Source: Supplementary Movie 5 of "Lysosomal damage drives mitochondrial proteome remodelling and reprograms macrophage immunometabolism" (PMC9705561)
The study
The authors injure lysosome membranes in macrophages made from human induced pluripotent stem cells (iPSDM), at doses described as sub-lethal, and ask whether this has any effect on nearby organelles, especially mitochondria.

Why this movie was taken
It is one of two close-up movies of regions that differ in the size of the lysosomes near the mitochondria; this one is the region with fewer small lysosomes (area "II"). Live cells express Lamp1-mNeonGreen (magenta, lysosome membrane) and are loaded with MitoTracker Deep Red, used here to follow mitochondrial membrane potential; its intensity is shown on an RGB rainbow colour scale. Cells are stimulated with 0.5 mM LLOMe, a lysosome-damaging agent. Three stacked panels show the same field: merge (top), mitochondria (middle), Lamp1 (bottom). Super-resolution (iSIM) imaging, one frame every 30 s, 21 frames, about 10 min; the printed number is the frame number. The time of LLOMe addition relative to frame 1 is not stated. Scale bar 5 µm.

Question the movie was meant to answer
What, if anything, happens to the MitoTracker signal and to the lysosomes in this region during LLOMe treatment, when, and where?

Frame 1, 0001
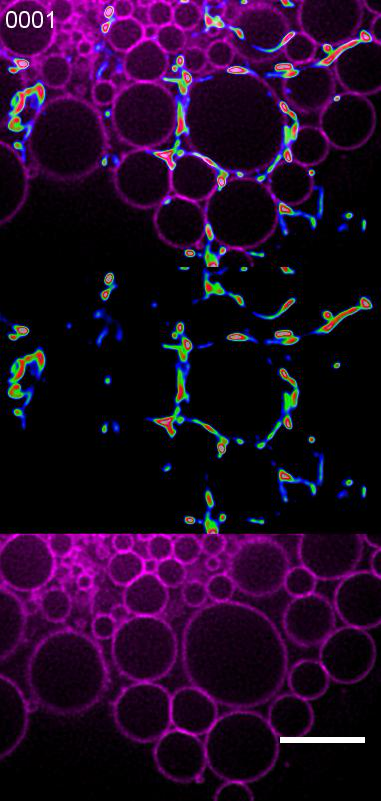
This human macrophage is crowded with lysosomes, and its mitochondria thread through the cytoplasm left between them. Lysosomes normally confine acid, calcium and proteases such as cathepsins behind a membrane rich in Lamp1. Mitochondria pump protons across their inner membrane, and the resulting potential draws in cationic MitoTracker. LLOMe enters lysosomes, where cathepsin C is known to convert it into membrane-damaging polymers. The experiment asks whether lysosomal contents leaking at sub-lethal doses, or signals from the injured membrane, disturb mitochondria nearby.

In this first frame, Lamp1 outlines closed rings around dark lumens, the largest about 6 µm across, while smaller lysosomes crowd one side of the field. Such rings show no gross rupture but cannot exclude small leaks. Because the timing of LLOMe addition is unknown, the swelling could predate the drug or be an early response to it.

The mitochondria are short rods and bent threads squeezed into the junctions between lysosomes and curving along the largest one, close enough for contact, though this resolution cannot prove it. Many segments hold strong MitoTracker signal, consistent with polarised mitochondria, while thin or isolated pieces are weaker, perhaps because they are less polarised, thinner or out of focus. This is the reference for later changes.

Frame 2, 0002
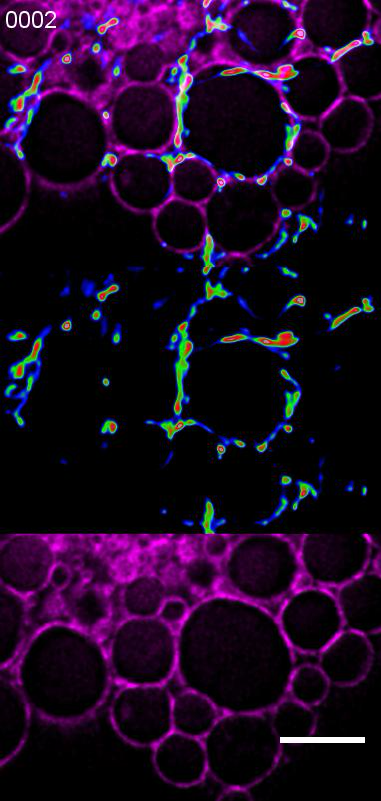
Several large lysosomes widen within 30 s. The largest goes from about 6.1 to 6.9 µm across, and its upper-right neighbour, the one above it and the one at the far left widen by roughly a fifth, while small rings at the outer margin keep their size. The widened lysosomes press together, with flatter shared walls and brighter Lamp1 along their contacts. Water uptake after LLOMe injury could swell them, but a plane moving closer to their equators would also widen them.

Near the top of the cell, many small, sharply ringed lysosomes give way to patchy, diffuse Lamp1. So many rings changing at once favours a shift in depth, bringing different lysosomes into focus, so I would not call this rupture.

The mitochondria show no general loss of potential. MitoTracker remains strong in the strand between the largest lysosome and its neighbour, and a longer strongly labelled segment now lies along the largest lysosome's upper edge. Other segments are weaker or have moved, so the pattern is redistribution, probably from mitochondria being carried along by the shifting lysosomes or passing through focus.

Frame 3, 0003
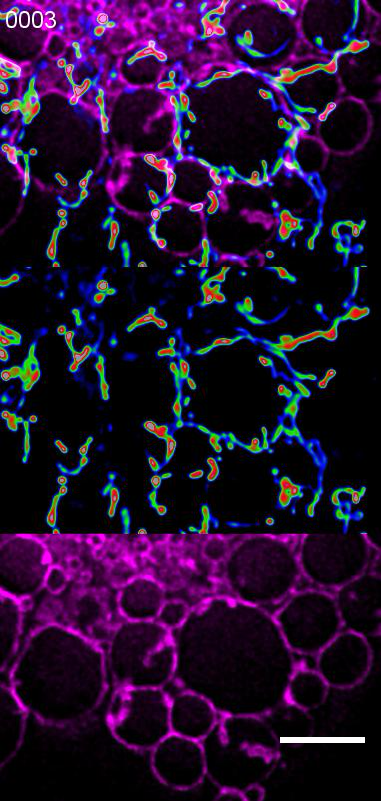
The mitochondria keep their potential, and many more strongly labelled ones come into view: rods, beads and a curved thread now lie below the large lysosome on the left, where there was almost no MitoTracker, and some overlap lysosome interiors. A macrophage cannot make this much mitochondrial mass in 30 s. The cell has probably shifted in depth, exposing mitochondria that run above or below the lysosomes, although fast transport or higher dye uptake could contribute.

Lamp1 also appears as a curved streak or irregular patches within the outlines of several lysosomes. These could be grazing views of their curved membranes or small lysosomes pressed against them, which fits a depth shift; LLOMe-induced membrane folding is the alternative. The large lysosomes stay closed and nearly unchanged in width, so there is no visible rupture or rapid swelling. Small rings are distinct again in places near the top, which weakens the earlier suggestion that small lysosomes had collapsed.

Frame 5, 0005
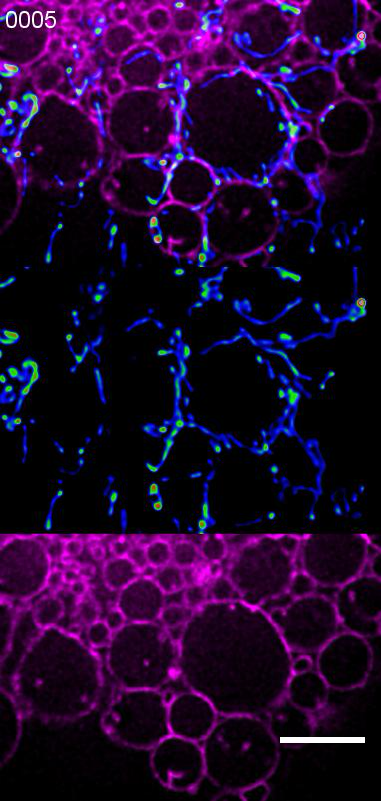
The mitochondria lose MitoTracker signal across most of the field within a minute, the first change that looks like a fall in membrane potential. Total signal drops by about 60%, stepwise and largely in place: the long strand above the largest lysosome and the branched mitochondria around it keep their courses while dropping from high to intermediate to low signal. Their thinner, beaded look may simply reflect dimming, so it does not establish fragmentation. A few beads beside a small lower lysosome and a cluster at the left stay stronger, so the loss is uneven.

Ions or proteases leaking from injured lysosomes could depolarise mitochondria, but no leak is visible. The largest lysosome stays closed at about 6.7 µm, while its upper-right neighbour, the far-left lysosome and the one above it narrow by about a tenth, and the last starts to lose its crisp rim. The irregular Lamp1 patches within several lysosome outlines dwindle to small bright spots, so they were short-lived there, as membrane folds or passing small lysosomes might be. Many small rings are distinct again, arguing against widespread collapse. They also suggest that depth is still changing, which could add to the dimming; bleaching is another possible contributor.

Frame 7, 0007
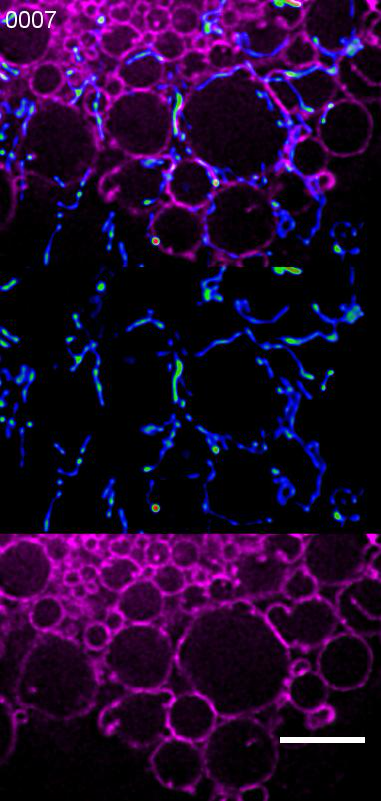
The mitochondria continue to lose MitoTracker signal, now more slowly and in selected places. The cluster at the left, which had stayed strong, fades over this minute, as do the strands around the small lysosomes below the largest one, where only one intense bead remains of a pair. By contrast, the thread above the largest lysosome holds its signal and even brightens locally, and a rod beside that lysosome stays strong. Bleaching alone should not spare neighbours like this, so local depolarisation becomes more plausible, though movement through focus is not excluded. One mitochondrion beside a lower lysosome now forms a small loop, possibly a stress-related shape or just a bent tubule.

One large lysosome loses its outline: the lysosome just above the largest, still a ring a minute ago, breaks into Lamp1 patches around a hazier interior. It may be collapsing, or its cap may be moving into the plane. The largest stays closed, but its upper-right neighbour develops a Lamp1 hook where the two meet, curling into the neighbour's lumen, and a curl at a lower-left lysosome becomes clearer. These could be infoldings, or small lysosomes docking or fusing; none demonstrates leakage.

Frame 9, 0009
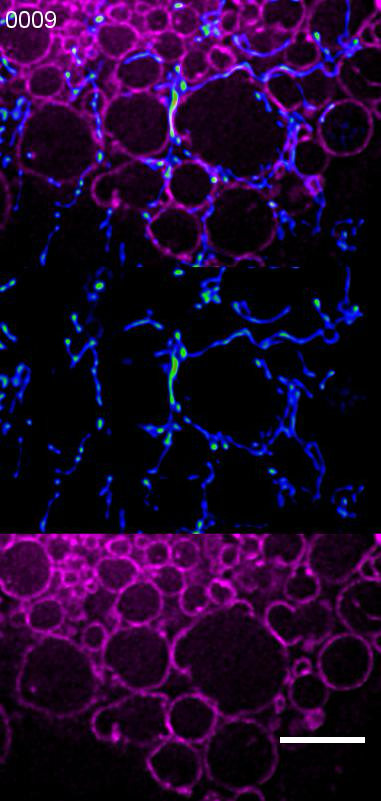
The mitochondria show little further general loss of MitoTracker over this minute: total signal dips by about a fifth and then mostly recovers, a swing more typical of depth than of potential. The rod between the largest lysosome and its left neighbour keeps its strong signal and looks longer, with bright beads at its upper end, where it meets the thread running over that lysosome. Alignment or contact is possible, but part of this gain comes with the general recovery. Other segments weaken: the bright stretch of thread at the upper right falls to low signal, and the intense bead beside a lower lysosome persists at first, then vanishes, through depolarisation or leaving focus. The small loop opens into short pieces, favouring a bent tubule over a stable stress-induced ring.

The lysosomes deform further. The upper-right neighbour of the largest becomes two unlike halves: a crisp lobe bounded by the hook, and a far side whose rim breaks up. The outline of the lysosome above is now lost in haze. The largest narrows only slightly, but its Lamp1 membrane curls inward at the lower left, beside the strongly labelled rod, and bulges at the top. Slack or remodelled membrane is plausible, as is docking with a neighbour. A polarised mitochondrion beside this fold argues against simple depolarisation by proximity.

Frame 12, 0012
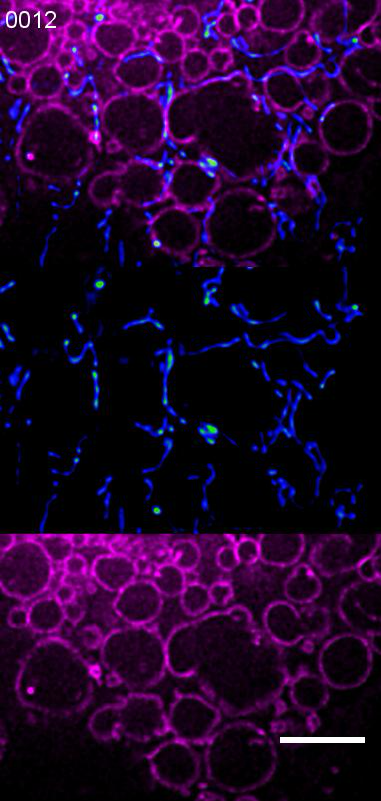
The largest lysosome remodels its membrane over these 90 s. The small Lamp1 curl at its lower left lengthens step by step into a hook reaching into the lumen, so that side now looks like a separate rounded lobe. The dark lumen continues past the hook's free end and the lysosome does not collapse. Its upper-right neighbour is further along the same course: the crisp lobe is now a C-shaped ring and the rest has become haze. A growing infold could do this, as could a partial wall between lysosomes that are fusing or lie at different depths. The lower-left lysosome with a similar curl now looks more like two adjoining compartments, which favours a wall there. Rings around the largest also narrow slightly together, through deflation or a shared depth change.

The mitochondria lose more MitoTracker, about 30% in total, unevenly. The rod beside the fold falls to intermediate signal with only its upper end still strong, and part of the thread above dims too, which weakens my earlier argument against a proximity effect. Yet a cluster beneath the same lysosome fades and then reappears strongly nearby, while a bead brightens on a lower lysosome's rim. A slow general decline thus underlies local changes to which movement or focus probably contributes.

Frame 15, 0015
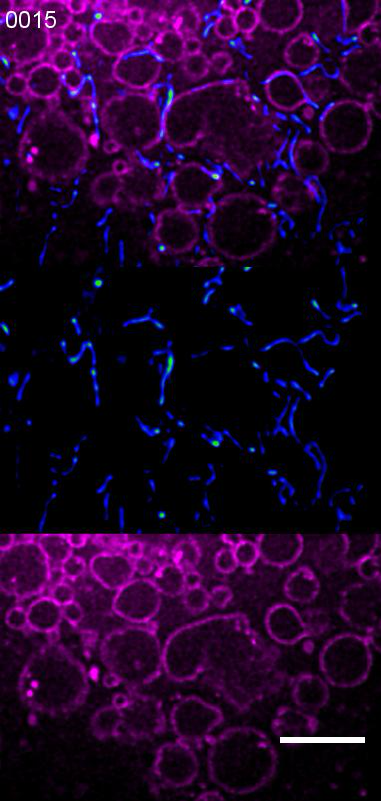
The largest lysosome loses its clean outline on one side. Its left lobe, bounded by the hook, stays sharply ringed, while the lower-right boundary blurs step by step and grainy Lamp1 haze fills the previously dark interior. The haze probably comes from membrane seen face-on, as that part flattens, deflates or crumples, or as its upper or lower surface enters the imaging plane. Its left neighbour, the lower-left pair and a large lysosome at the upper right turn hazy too, while one ring to the right and those below stay crisp. The crisp rings narrow together, the small lower one from about 2.7 to 2.4 µm, and the C-shaped lobe of the upper-right neighbour closes almost into a ring. A plane sliding toward the caps of lysosomes lying at different heights could produce both haze and narrowing; shared deflation could too. Membrane failure is possible, but no release of contents is visible.

The mitochondria lose roughly another quarter of their MitoTracker, mostly as weak segments drop out rather than as a fall in the stronger ones. The thread over this lysosome breaks into faint pieces, through dimming, fragmentation or leaving focus. The rod beside its left lobe keeps a strong upper segment, so proximity alone still does not predict loss. A bead on a lower lysosome's rim dims and recovers within a minute, which favours movement through focus over lasting depolarisation there.

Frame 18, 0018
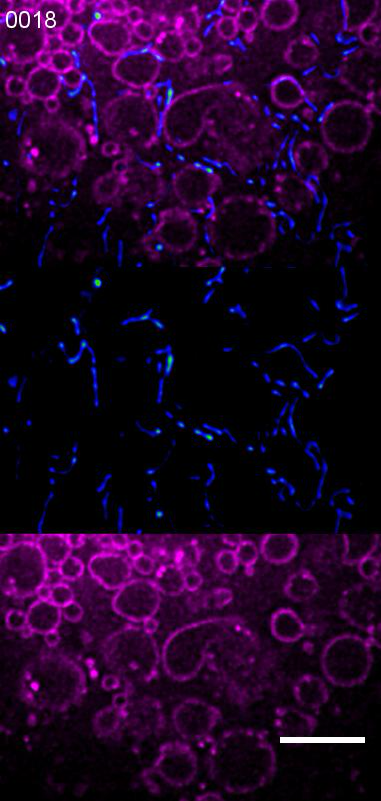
The largest lysosome keeps changing shape: over these 90 s the hook extends upward into a smooth, continuous Lamp1 wall, so the left lobe is now nearly enclosed, while the rest stays hazy and poorly bounded. That fits a deep infold or a partition between compartments better than a breaking membrane. The upper-right neighbour's surviving lobe becomes a closed, bright ring and narrows from about 2.1 to 1.7 µm. The large lysosome below also narrows, and its crisp rim becomes faint and beaded around a slightly grainier interior, while a ring to the right stays sharp. Because rings across the field narrow together, a continuing depth change probably contributes; progressive deflation would look similar, and no leak is visible.

The mitochondria lose about another fifth of their MitoTracker, mostly at the right, where the threads thin and break into shorter pieces, whereas the branched threads over the left lysosomes hold better. A bead on a small lysosome's rim flares to the strongest signal nearby, then is replaced within 30 s by short, weaker rods. A brief potential change or a mitochondrion turning through focus could explain this. The upper part of the rod beside the folded lobe still holds its signal.

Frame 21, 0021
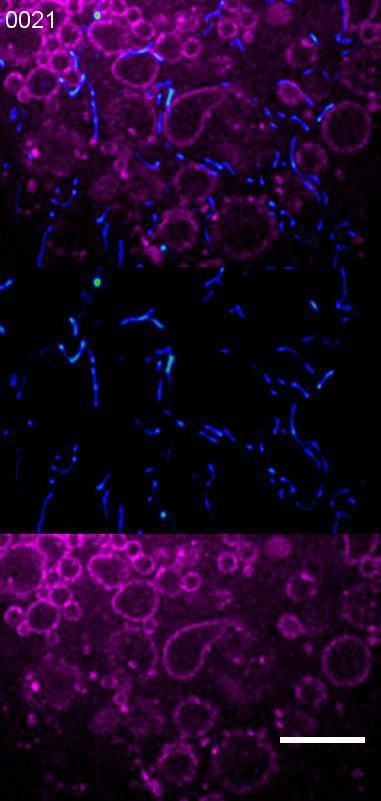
The left lobe of the largest lysosome becomes almost fully enclosed: its inner Lamp1 wall rises until it meets the upper rim, making a smooth teardrop with a tapered neck. Infolding, division or a partition between compartments at different depths could produce this, but a continuous wall argues against rupture of this lobe. The remainder fades into haze. At the upper right, two clear rings become filled discs; one, the surviving lobe of the largest lysosome's neighbour, narrows from about 1.7 to 0.9 µm. That is expected when focus reaches the cap of a sphere, and other rings narrow at the same time, which strengthens a depth change over spreading slackening, though real shrinkage remains possible.

The mitochondria end this interval near the MitoTracker level at which it began, after a dip and a rebound that probably reflect focus. A bright pair above a small lower lysosome dims within 30 s, whereas the rod beside the lobe stays strong. Pieces at the right fade and then reappear as a longer strand in the rebound, weakening the case for lasting fragmentation. Signal is best kept over the left lysosomes, toward the crowd of small ones, and weakest at the right and below. Overall, the main loss came early and a slower, uneven decline followed; proximity to large lysosomes alone does not predict it, and the movie cannot establish LLOMe as its cause.

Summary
Macrophage lysosomes confine acid, calcium and proteases within Lamp1-rich membranes, while mitochondria maintain the potential that draws in MitoTracker. At frame 1 (0 min), large, closed lysosomes pack together and strongly labelled mitochondria thread between them. Several large lysosomes look 10–25% wider by frame 2 (0.5 min), and more mitochondria come into view by frame 3 (1 min), probably through a depth shift.

Between frames 3 and 5 (1–2 min), total MitoTracker falls by about 60% while many mitochondria keep their courses. The loss then slows but does not stop: the total more than halves again between frames 9 and 21 (4–10 min), partly as weak segments drop out. Mitochondria over the left lysosomes, toward the small ones, keep more signal than those at the right and below.

Lysosomes deform one after another. The one above the largest loses its outline at frames 5–9 (2–4 min). Its upper-right neighbour folds from frames 6–7, then half of it turns to haze. In the largest, a curl at frame 9 becomes a hook by frame 12 (5.5 min) and a nearly closed teardrop by frame 21, with haze around it from frame 15 (7 min). From about frame 9, many rings narrow together. Injury, deflation and changing depth could each contribute; leakage itself is never visible.

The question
The movie answers partly. MitoTracker falls fastest between frames 3 and 5, across the field, then declines slowly and unevenly. The companion movie shows another region of the same cell under the same exposure: there about two thirds of the frame-3 signal remains at frame 5, against two fifths here, though both end below a tenth. Bleaching alone therefore does not explain the early fall, which fits earlier depolarisation in the region with fewer small lysosomes. Focus could still contribute, since brief swings in signal occur across the whole cell.

Early lysosome changes, the widening and brief Lamp1 patches inside outlines, appear by frames 2–3, before or with the main fall. Clear folding and loss of outline follow it, from frames 5–9 onward. This order neither proves nor excludes small leaks as the cause.

The movie cannot assign the cause to LLOMe, because there is no untreated control or stated addition time, and two regions of one cell cannot test the effect of lysosome size.

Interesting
First, the upper-right neighbour (frames 6–18) and then the largest lysosome (frames 9–21) form smooth lobes while the rest turns to haze. This could be infolding after volume loss, or division. I am confident of the repeated shape change in this plane, but not of its mechanism. Fast z-stacks with a lumenal dextran would show whether the compartments remain continuous.

Second, lysosomes narrow together between frames 9 and 21; a small lower one goes from about 2.9 to 2.0 µm, while one near the small-lysosome crowd barely changes. Deflation could do this, but so could a shift of about 1 µm toward the caps of spheres at different heights, so apparent fragility of large lysosomes is uncertain. Volume imaging with Galectin-3 and ESCRT reporters could separate these.

Third, the rod beside the folding lobe and mitochondria on the left retain more MitoTracker than those elsewhere (frames 9–21). They might be protected, or simply thicker, overlapping or better focused. The relative difference is clear; its meaning is uncertain. A ratiometric potential measurement, normalised to a potential-independent mitochondrial marker and mapped against lysosomal leakage, would test this.

